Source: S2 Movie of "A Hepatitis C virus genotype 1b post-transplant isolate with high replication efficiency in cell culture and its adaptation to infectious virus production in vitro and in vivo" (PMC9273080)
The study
The authors work with a genotype 1b HCV isolate from a liver-transplant patient, passage it in human Huh7-derived hepatoma cells, and study its replication, virus production and transmission between cells. JC1, a genotype 2a chimeric HCV, is the reference virus.

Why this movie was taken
It belongs to live imaging of the co-culture spread assay, and shows JC1. HCV-positive donor Huh7-Lunet CD81 cells carry a GFP reporter (green); initially naive recipient cells carry an mCherry reporter (red). In both, the fluorescent protein with a nuclear localisation signal is fused to MAVS, which holds it at mitochondria in the cytoplasm. The HCV NS3-4A protease can cut it free, so signal in the nucleus reports HCV in that cell. In the assay, donors and recipients are seeded 1:5. One panel, both colours merged; one image every 30 min for 72 h; printed clock runs from 00:00:00 to 72:00:00 (hours first). Scale bar 20 µm.

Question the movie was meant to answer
Does the reporter in red recipient cells change location during co-culture, and if so when, and where are those cells relative to green donor cells?

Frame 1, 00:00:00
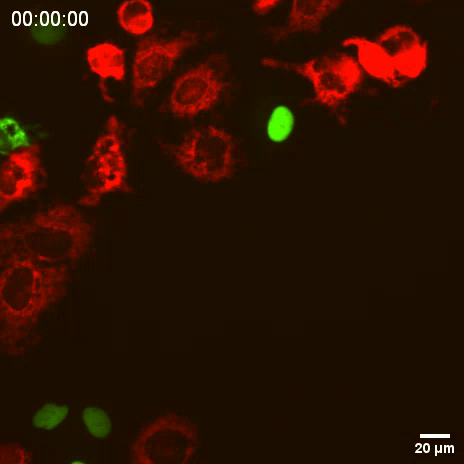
This co-culture is built to catch HCV passing from infected donor hepatoma cells to naive recipients, and at the start the virus reports itself almost only in donors. MAVS anchors each reporter in the mitochondrial outer membrane. When viral RNA is translated, NS3-4A forms and cuts MAVS, as it does to blunt innate antiviral signalling in other work; the freed fluorescent protein then enters the nucleus through its localisation signal. Nuclear reporter therefore marks viral protease activity, a step later than virus entry.

Most GFP donors hold their signal in smooth oval nuclei, so their reporter has been cleaved. One donor at the edge of the group keeps GFP in a cytoplasmic network, so it probably has little or no protease activity. The mCherry recipients mostly show a reticular, perinuclear mitochondrial pattern around darker nuclei, meaning largely intact reporter. One oval recipient has some signal over its nucleus, but it is weak and could be out-of-focus cytoplasm; the rounded, very bright recipients cannot be scored.

A strongly GFP-positive donor lies a few tens of micrometres from several recipients, without visible contact, although its cytoplasm is unlabelled and may extend further. The test is whether mCherry moves into recipient nuclei, and whether nearby cells do so first.

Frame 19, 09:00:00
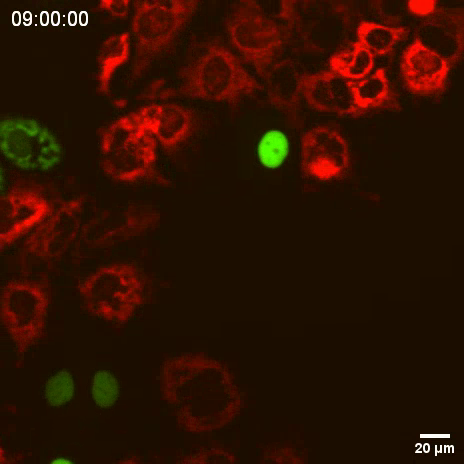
Nine hours into co-culture, the recipients are settling and probably dividing, but none clearly shows viral protease activity. Their mCherry remains a mitochondrial network around darker nuclei, even in cells near donors. Donor nuclei stay filled with GFP, so cleavage there persists. Virus may already have entered recipients unseen, since uncoating, translation and enough NS3-4A must come before relocation.

Two recipients divide close to donors. The one nearest the bright donor rounds up between 2 and 3 h, and by 4 h two spread cells occupy its place; one settles roughly 10 µm from the donor nucleus, yet keeps mitochondrial mCherry massed beside a dark nucleus. A dim recipient next to the pair of dimmer GFP nuclei contracts at 3:30 and is two rounded bodies at 4 h, one of them about 20 µm from the nearer GFP nucleus, centre to centre, and almost touching it. By 5 h the two daughters have spread side by side with dark nuclei, then drift away from that donor. Both places would allow transfer by contact, but nothing yet reports it.

The saturated recipients have flattened and can mostly be scored as uncleaved. The early oval recipient's nuclear haze has not clearly grown, favouring out-of-focus cytoplasm. The network-bearing donor shows faint GFP over its nucleus, perhaps limited cleavage.

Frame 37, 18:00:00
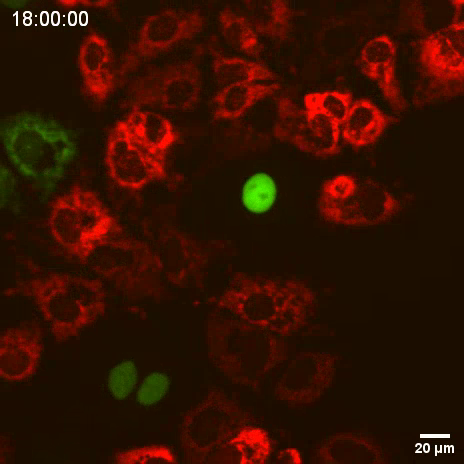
By 18 h, viral protease activity still shows no clear spread into recipients: their mCherry remains on mitochondria around darker nuclei. Donor nuclei keep their GFP, so the source persists. Any virus transferred so far is probably still entering or building up NS3-4A, though no transfer at all would look the same.

The most informative recipient stayed near the bright donor until about 13.5 h, moving along with it, then the gap widened to nearly 30 µm from the donor nucleus. Its dense mitochondrial mass drew into a ring around a small dark core, while the main nucleus stayed dark. That suggests organelle rearrangement rather than reporter release. Hours of proximity have therefore not yet produced detectable cleavage.

Recipients keep proliferating: one rounds up at 13.5 h, with a likely daughter pair by 16.5 h, both uncleaved. The network-bearing donor remains mostly mitochondrial, with no clear nuclear gain. Two dim GFP nuclei migrate together, suggesting sister cells or one binucleate donor.

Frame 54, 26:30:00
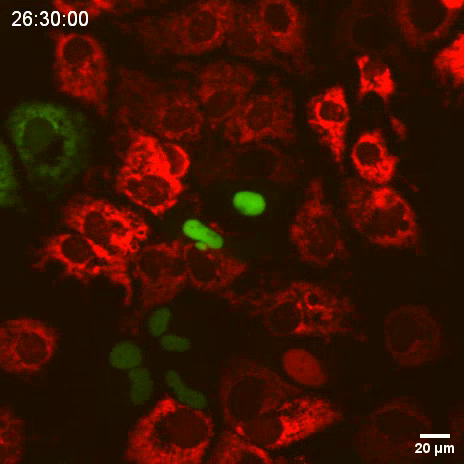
Viral protease activity has now reached a recipient. In a dim recipient beyond the lower donor group, the nucleus is darker than its cytoplasm until about 19:30, matches it by 21 h, outshines it by 22 h, and keeps filling to 26:30 while the mitochondrial pattern fades. A rise over about five hours fits NS3-4A building up and cutting more MAVS, so infection probably began hours earlier. The converting nucleus lies roughly 75 µm from the nearest GFP nucleus, centre to centre, farther than several uncleaved recipients. But this cell is apparently a daughter of the recipient that divided against a dim donor at 4 h, so virus could have been passed then; neither contact nor free virus is excluded.

Donors divide while infected, though abnormally. The two dim nuclei merge into one GFP cloud at 19:30, showing they shared a binucleate cell. At 20 h that rounded, GFP-filled cell directly abuts a neighbouring dim recipient whose nucleus is still dark, so donor cytoplasm reaches farther than its nuclear label shows. Five nuclear bodies follow by 21 h, suggesting multipolar mitosis. The bright donor's GFP fills its whole cell at 23:30 and two separate bodies at 24 h, then returns to two nuclei plus a probable micronucleus. Cleaved GFP evidently re-enters nuclei after division.

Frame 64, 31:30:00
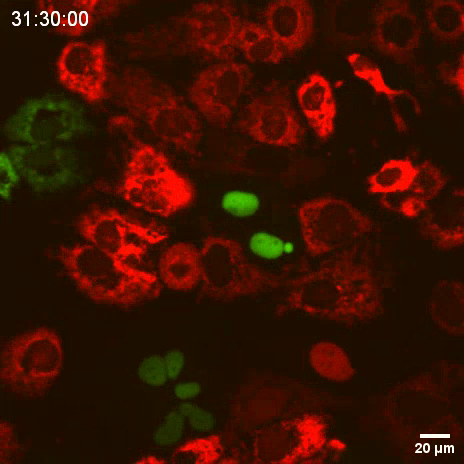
Viral protease activity persists in the converted recipient, whose mCherry stays nuclear, and is now starting in a second one. In a dim recipient between that cell and the five-nucleus donor group, the nucleus stays darker than the cytoplasm until about 28:30, matches it by 29:30 and outshines it by 30:30. This steady rise while the cytoplasm hardly changes favours early cleavage over a focus shift. The nucleus lies roughly 50 µm from the nearest GFP nucleus, centre to centre, but this is the recipient that the rounded donor touched at 20 h. About nine to ten hours between contact and detectable cleavage would fit transfer then, without proving it.

The network-bearing donor rounds up at 29 h, its GFP mitochondria ringing a dark core, and becomes two spread daughters by 30 h. Both keep dark nuclei, so the faint nuclear GFP noted earlier probably was not meaningful cleavage. A recipient near the bright donor's right side also divides at about 28 h without relocation, and another beside the donors is rounding at 31:30, probably entering mitosis.

The bright donor's sister nuclei remain filled, one still with its micronucleus. Recipients close to them stay uncleaved, so proximity alone still does not predict conversion.

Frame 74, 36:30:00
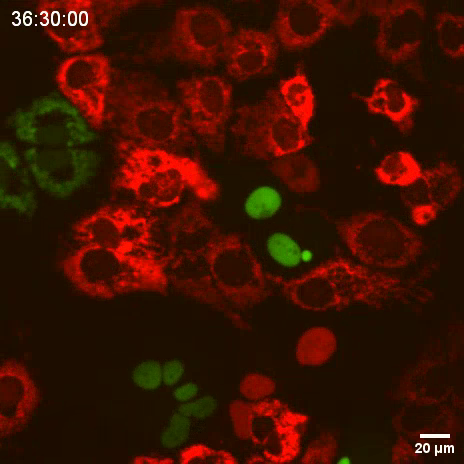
Viral protease activity is now clear in the second recipient, which divides soon after its nucleus began to fill. At 32 h the cell contracts around a darker core, at 32:30 it is two rounded bodies filled with mCherry, at 33 h the signal is a diffuse cloud as they re-spread, and by 33:30 it has gathered into two nuclei. This fits mitosis: the nuclear envelope probably opened, then freed reporter was re-imported into both daughter nuclei. One converted cell thus became two positive nuclei without a new transmission. The nearer lies about 25 µm from a GFP nucleus, centre to centre. The first converted recipient stays filled.

A very bright recipient beside the new pair also rounds up, at 34:30, and by 36 h shows two dark nuclei, so division alone does not fill nuclei.

Recipients beside the bright donor still lack clear cleavage. The one rounding at 31:30 has produced two spread cells with mitochondrial mCherry by 32:30. Just above the donor, a dim recipient abruptly compacts at 36:30, more likely entering mitosis than converting. A small GFP-positive body also appears at the lower field edge, suggesting that unseen donors nearby make source distances uncertain.

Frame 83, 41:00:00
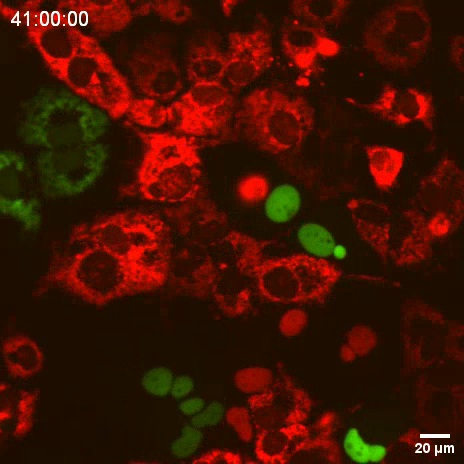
Viral protease activity now spreads through the recipients by cell division rather than by a visible new infection. The first converted recipient disperses its nuclear mCherry into a cloud at 37–38 h and gathers it into two nuclei by 39 h, one with a lobe or micronucleus. As in the second conversion, freed reporter probably escaped at envelope breakdown and was re-imported. Four positive nuclei therefore trace to only two conversions.

Uncleaved recipients behave differently: three more round up and re-spread as apparent daughter pairs, including two beside the bright donor, keeping mitochondrial mCherry and dark nuclei. The dim recipient above that donor re-spreads with a dark nucleus, so its compaction was not conversion.

A rounded, saturated body touching a bright-donor nucleus comes from fragments at the edge of a bright recipient and cannot be scored. Another bright recipient collapses and sheds fragments, probably dying. A lobed GFP nucleus entering at the lower edge confirms that donors lay outside the field.

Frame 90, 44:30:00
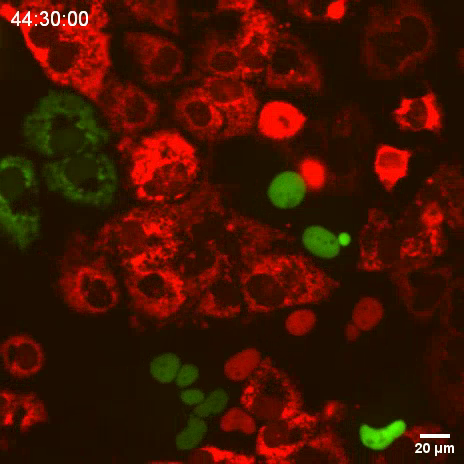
No further recipient clearly gains viral protease activity in this interval, so the four mCherry-positive nuclei still trace to two conversions. Their nuclei stay filled, showing that cleavage products persist after division.

Uncleaved recipients keep proliferating. One in the left cluster rounds up around a dark core at 42 h, and by 43 h two spread cells with mitochondrial mCherry and dark nuclei occupy its place. The recipient above the bright donor contracts between 43:30 and 44 h, and its mitochondria now surround a small dark core, so it is probably in mitosis rather than converting. In the lower recipient group, a nucleus beside a converted one looks faintly filled, but cytoplasmic haze could explain this.

The saturated body stays with the bright donor, passing around its moving nucleus; it is probably debris adhering to or engulfed by the donor. The cell beside the earlier shed fragments has re-spread with a dark nucleus, so my suggestion that it was dying now looks doubtful.

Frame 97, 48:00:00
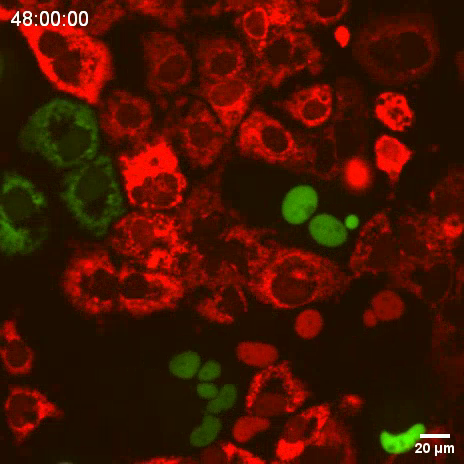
No new recipient clearly gains viral protease activity between 44:30 and 48 h. The four converted nuclei keep their mCherry and still trace to two conversions.

The recipient above the bright donor was indeed in mitosis: it pinches into two bodies at 45 h, and by 46 h the daughters are re-spreading with mitochondrial mCherry around dark nuclei. An uncleaved reporter thus stays on mitochondria through division, so mitosis alone does not mimic conversion. A small, bright recipient farther from that donor retracts at 47 h and shows several dark holes by 48 h; it could be entering mitosis, or vacuolating and dying.

The bright donor's two nuclei draw together, from about 40 to 25 µm apart. GFP filled two separate bodies when they formed at 24 h, so they are probably neighbouring sister cells. The saturated body separates from them, weakening my suggestion that the donor had engulfed it. The large recipient just below has its mCherry cytoplasm within about 10 µm of the micronucleated donor's nucleus. Haze lies over its own nucleus, but overlying mitochondria could explain it.

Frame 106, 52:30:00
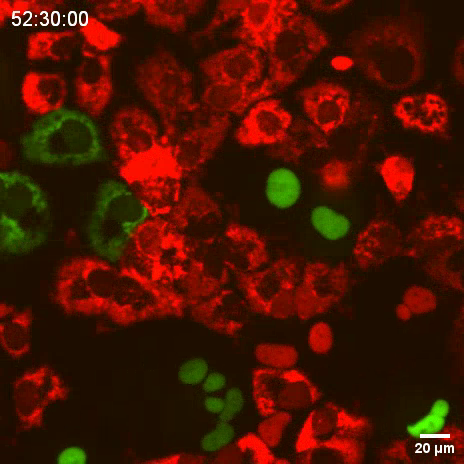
A third conversion seems to be starting, while the four established nuclei still hold mCherry. The large recipient below the bright donor, the one with haze over its nucleus, rounds up at 48:30 and is dividing by 49 h. Its daughters re-form mitochondrial networks around darker nuclei. From about 51 h each shows a smooth mCherry patch facing its sister, and the patch in one of them brightens further by 52:30. At onset they lie about 55–60 µm from the nearest GFP nucleus, centre to centre, although their parent's cytoplasm had been within about 10 µm of one for hours. Inherited infection could bring both sisters to the cleavage threshold together, but overlapping cytoplasm is not excluded. In the lower group, the hazy nucleus beside a converted one has not clearly progressed.

A bright binucleate recipient contracts around a dark core at 50 h and splits into about four bodies by 51 h, probably by multipolar mitosis. The products visibly re-spreading keep dark nuclei, so abnormal division occurs without detected cleavage.

The bright donor's micronucleus vanishes between 52 and 52:30 as faint GFP haze appears nearby, suggesting rupture, though it may have left focus. The small recipient re-spreads still full of holes, favouring vacuolation over mitosis.

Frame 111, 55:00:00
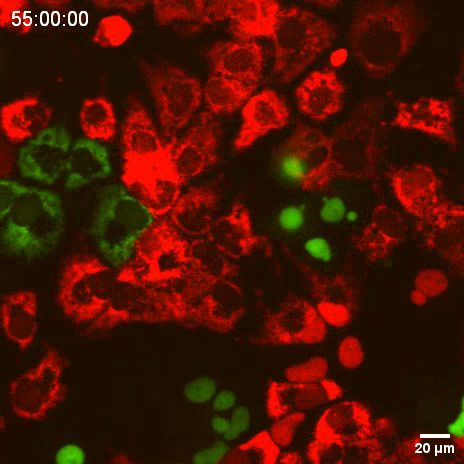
Viral protease activity is now clear in a third recipient lineage. In one of the two suspected sisters, the smooth mCherry patch brightens sharply between 53:30 and 54:30 into a filled oval nucleus as its mitochondrial network fades. The other sister's patch fills more weakly and its network persists, so it is probably cleaved only in part. Unequal inheritance of viral RNA or protease could explain the lag. The brighter nucleus lies about 45 µm from the nearest GFP nucleus. The hazy nucleus in the lower group has not progressed.

Both bright donor sisters divide: at 53 h GFP fills their two separate cell bodies, and by 54:30 it has gathered into four nuclei plus small micronuclei. This near-synchronous mitosis multiplies infected donors and brings one daughter against uncleaved recipients. A network-bearing donor also divides, with both daughters keeping dark nuclei and mitochondrial GFP.

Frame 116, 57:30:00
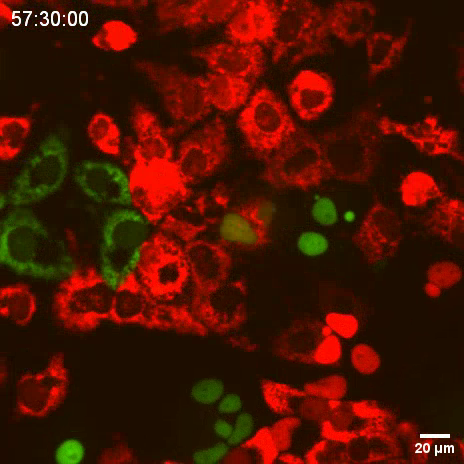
A donor and a recipient now appear to share one cytoplasm, suggesting cell-cell fusion beside uncleaved recipients. A bright-donor daughter's nucleus is still full of GFP at 56 h. By 56:30 it has emptied, a faint GFP halo surrounds the area, and a larger nucleus about 45 µm away, against a recipient's mitochondrial mCherry and apparently that recipient's own, has filled with GFP. It holds about a third of the lost signal at 56:30 and, with a fainter mixed nucleus that appears between the two sites, about two thirds by 57:30, while neighbouring donors keep theirs. The fainter nucleus may be the donor's, nearly emptied. Both gain mCherry. Fusion would explain GFP passing between nuclei and release of mCherry by the donor's existing NS3-4A, much faster than a new infection could. Engulfment remains possible, so this should not be counted as ordinary transmission. Another donor daughter's GFP blurs at 55:30 and is lost by 56 h, through focus loss or cell damage.

The lagging sister in the third lineage fills its nucleus strongly by 56:30 as its network dims, confirming delayed cleavage and making six positive nuclei from three conversions.

Uncleaved recipients keep dividing: one in the central cluster and one at the upper right each produce apparent daughters with mitochondrial mCherry.

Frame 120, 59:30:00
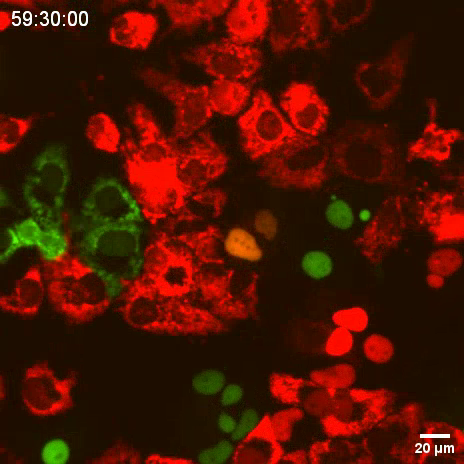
The suspected donor-recipient fusion now looks much stronger, because two nuclei are filling from shared pools of both cleaved reporters. The GFP they hold climbs and levels off by 59:30 at about four fifths of what the donor nucleus lost, so most of that protein was passed on rather than destroyed. Both mixed nuclei shift steadily toward mCherry, the larger one brightening most, while the mitochondrial mCherry beside them shrinks and is essentially gone by 59 h. In a shared cytoplasm, the donor's existing NS3-4A would cut the recipient's MAVS reporter and both nuclei would import the product. Chance overlap is now unlikely, since it would not empty the mitochondria. Engulfment of one cell by the other is not fully excluded, and the membranes are unlabelled.

No ordinary recipient clearly converts. The one beside the donor's micronucleus keeps a mitochondrial network, and the established positive nuclei stay filled.

Division continues without relocation. A network-bearing donor rounds up by 58:30 and becomes two bodies by 59:30, its GFP still cytoplasmic. A central-cluster recipient also rounds at 58:30 and re-spreads within an hour, probably after mitosis.

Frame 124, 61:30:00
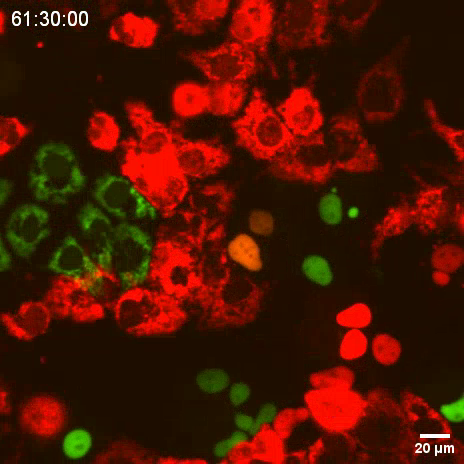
No further ordinary recipient clearly gains viral protease activity, and most of the visible change is cell division. The isolated recipient near the lower-left donor draws its mitochondria into a ring by 61 h and fills diffusely at 61:30, probably because mitosis has mixed its contents; only mCherry left in its daughters' nuclei would show conversion. The lower-group recipient with hazy nuclei contracts abruptly at 61:30 into a saturated body, probably also in mitosis, and cannot be scored. A dim upper-right recipient compacts at 60:30 and re-spreads by 61 h with mitochondrial mCherry.

The uncleaved, network-bearing donors also multiply: one rounds at 60:30 and appears as two spread cells by 61 h, both with dark nuclei. Where this group meets recipients, GFP and mCherry mix only in cytoplasm, suggesting overlapping cells. The suspected fusion differs, since both its nuclei hold both reporters. Another GFP-positive donor nucleus enters at the right edge.

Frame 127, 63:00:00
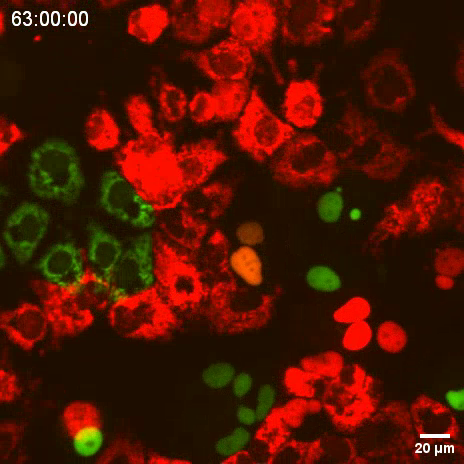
No additional recipient has unambiguously gained viral protease activity, and division again explains most of the change. The saturated body in the lower group was in mitosis: it becomes two bodies by 62 h, and by 62:30 the re-spreading one carries clumped mCherry around dark spaces, consistent with an uncleaved reporter on mitochondria. Its partner is still too bright to score. A rounded recipient in the upper central group also separates into two bodies by 62:30, at least one with a dark nucleus.

The isolated lower-left recipient is less clear. Its diffuse mCherry fades at 62 h, then reappears as a compact, smooth body overlapping the GFP donor nucleus, with no obvious daughter pair, which weakens my mitosis reading. Release and nuclear import of mCherry is possible, but so is a rounded cell lying over the donor. Both signals coincide only in the overlap, so this does not yet resemble fusion.

The suspected fused cell keeps both reporters in both nuclei, and established converted nuclei stay filled.

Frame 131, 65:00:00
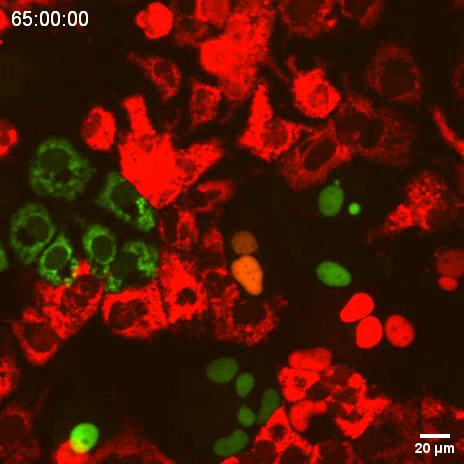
No new recipient clearly gains viral protease activity, and the doubtful lower-left recipient now looks like overlap rather than conversion or fusion. Its compact mCherry body slides over the donor's GFP nucleus, covers it almost completely at 64 h, and emerges on the other side by 64:30. The donor nucleus is left almost purely GFP, whereas imported mCherry would have stayed in it. The suspected fused cell behaves differently: both its nuclei still carry both reporters.

The lower-group partner that was too bright to score has re-spread by 65 h with mCherry around a dark nucleus, so neither daughter of that division shows cleavage. In the upper central group, a recipient with a clear dark nucleus contracts at 64:30 into a saturated body by 65 h, probably entering mitosis. The recipient roughly 30 µm from the micronucleated donor's nucleus keeps a sharply dark nucleus, so proximity still does not ensure conversion. Established converted nuclei stay filled.

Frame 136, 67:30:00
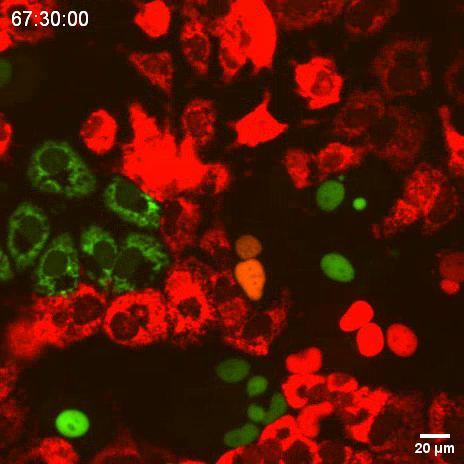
Uncleaved recipients keep dividing beside infected donors, and no ordinary recipient clearly gains viral protease activity. The recipient next to the micronucleated donor, which had a sharply dark nucleus, rounds up around a dark core at 66:30. It is two bodies by 67 h, both pressed close to that donor's GFP nucleus, and by 67:30 they are re-spreading with mottled, mitochondrial mCherry. Even such close apposition has not produced detectable cleavage, though virus may have entered without yet making enough NS3-4A.

The upper-central saturated body was in mitosis, as suspected: by 66 h two apparent daughters show mCherry around dark nuclei. A lower-left-cluster recipient also rounds at 66:30, probably to divide. A central recipient contracts into an angular, saturated cell whose nucleus disappears under the glare; that could be thickening or early cleavage, so it cannot be scored.

The doubtful lower-left recipient has separated from its donor, leaving a purely GFP nucleus, which confirms overlap. The suspected fused cell and the converted nuclei keep their signals.

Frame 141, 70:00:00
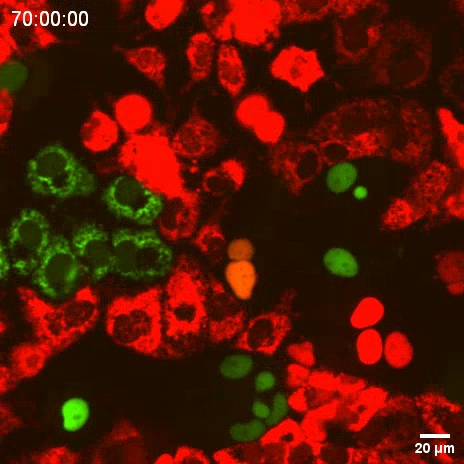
Viral protease activity may be starting in one more recipient, while a recipient already converted in the lower group probably divides. At the lower edge, beside the bright lower-left donor, a dim recipient coming into view shows a smooth mCherry area next to a dark round one. From 68:30 to 70 h the smooth area brightens steadily while the dark one does not, as in the early third lineage. It lies roughly 40 µm from the donor's nucleus. The cell is cut by the field edge, so an overlapping neighbour is possible.

In the converted recipient, the smooth, nucleus-like mCherry body spreads into a dimmer cloud at 68 h and gathers into two or three compact bodies by 70 h. This fits freed reporter escaping at envelope breakdown and re-entering new nuclei, perhaps lobed or unequal ones, and adds no new transmission.

The two recipient daughters beside the micronucleated donor have re-spread, and from about 69 h both show mitochondrial mCherry around sharply dark nuclei, one almost touching the donor's GFP nucleus. The lower-left-cluster recipient that rounded at 66:30 is still a rounded ring without visible daughters.

The angular central recipient rounds by 69:30 and is two bodies by 70 h, so its contraction was probably pre-mitotic; its glare still prevents scoring. A very bright neighbour near the network-bearing donors also rounds at 69:30. The suspected fused cell keeps both reporters in both nuclei.

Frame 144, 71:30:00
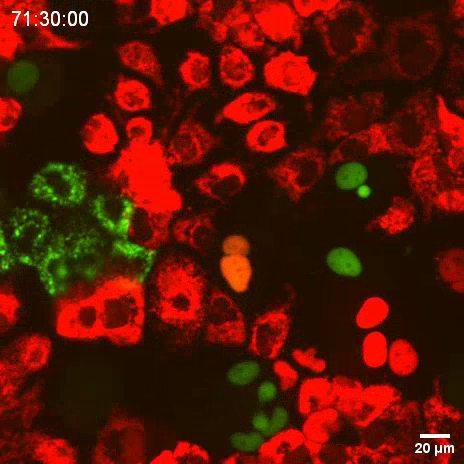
Viral protease activity may be advancing in the lower-edge recipient: its smooth mCherry area keeps brightening through 71:30 while the dark area beside it does not. This favours early cleavage, but the nucleus is not yet cleanly outlined, so it stays a candidate.

Two divisions left open at 70 h resolve as uncleaved. The angular central cell's two rounded daughters flatten from 70:30 into cells with mitochondrial mCherry around dark nuclei, so its earlier glare was not conversion. The very bright neighbour of the network-bearing donors separates into two bodies by 70:30, and its apparent daughters also show darker nuclei as they spread.

The bright lower-left donor loses its nuclear signal. Its nucleus rounds at 70:30, looks blurred and haloed at 71 h, and by 71:30 leaves only a very faint, broad haze. Earlier mitoses of the bright donors kept GFP as a strong cell-filling cloud, so detachment from the focal plane or lysis looks more likely than division.

Two recipients crowd together and press against the network-bearing donors. GFP and mCherry mix only at their border while recipient nuclei stay dark, favouring overlap over fusion. The suspected fused cell keeps both reporters in both nuclei.

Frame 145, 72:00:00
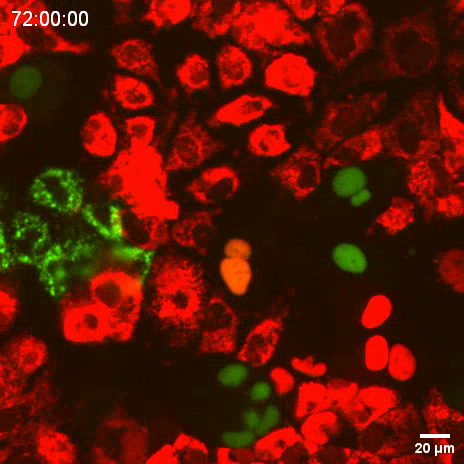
Viral protease activity is probably still rising in the lower-edge recipient, whose smooth mCherry area is brightest at 72 h, but no other new recipient shows it. The two recipients crowded against the network-bearing donors slide past each other but keep mitochondrial mCherry around dark nuclei, and the daughters near the micronucleated donor also stay uncleaved. The suspected fused cell still carries both reporters in both nuclei. The faded lower-left donor's haze is essentially gone and no nuclei have re-formed, favouring detachment or lysis over mitosis.

Over 72 h, mCherry clearly relocated in three recipient lineages, detectably from about 21–22, 30 and 51 h, with the suspected fusion near 57 h kept separate and a fourth candidate from about 69 h. The long delays fit an infection that must build up NS3-4A. At onset the converting nuclei lay roughly 50–80 µm from the nearest visible GFP nucleus, but each lineage had been beside or touching a donor earlier, at about 4, 20 and 43–48 h. Other close recipients stayed negative. With membranes unlabelled and donors beyond the field, this movie is compatible with contact transfer but cannot separate it from free virus.

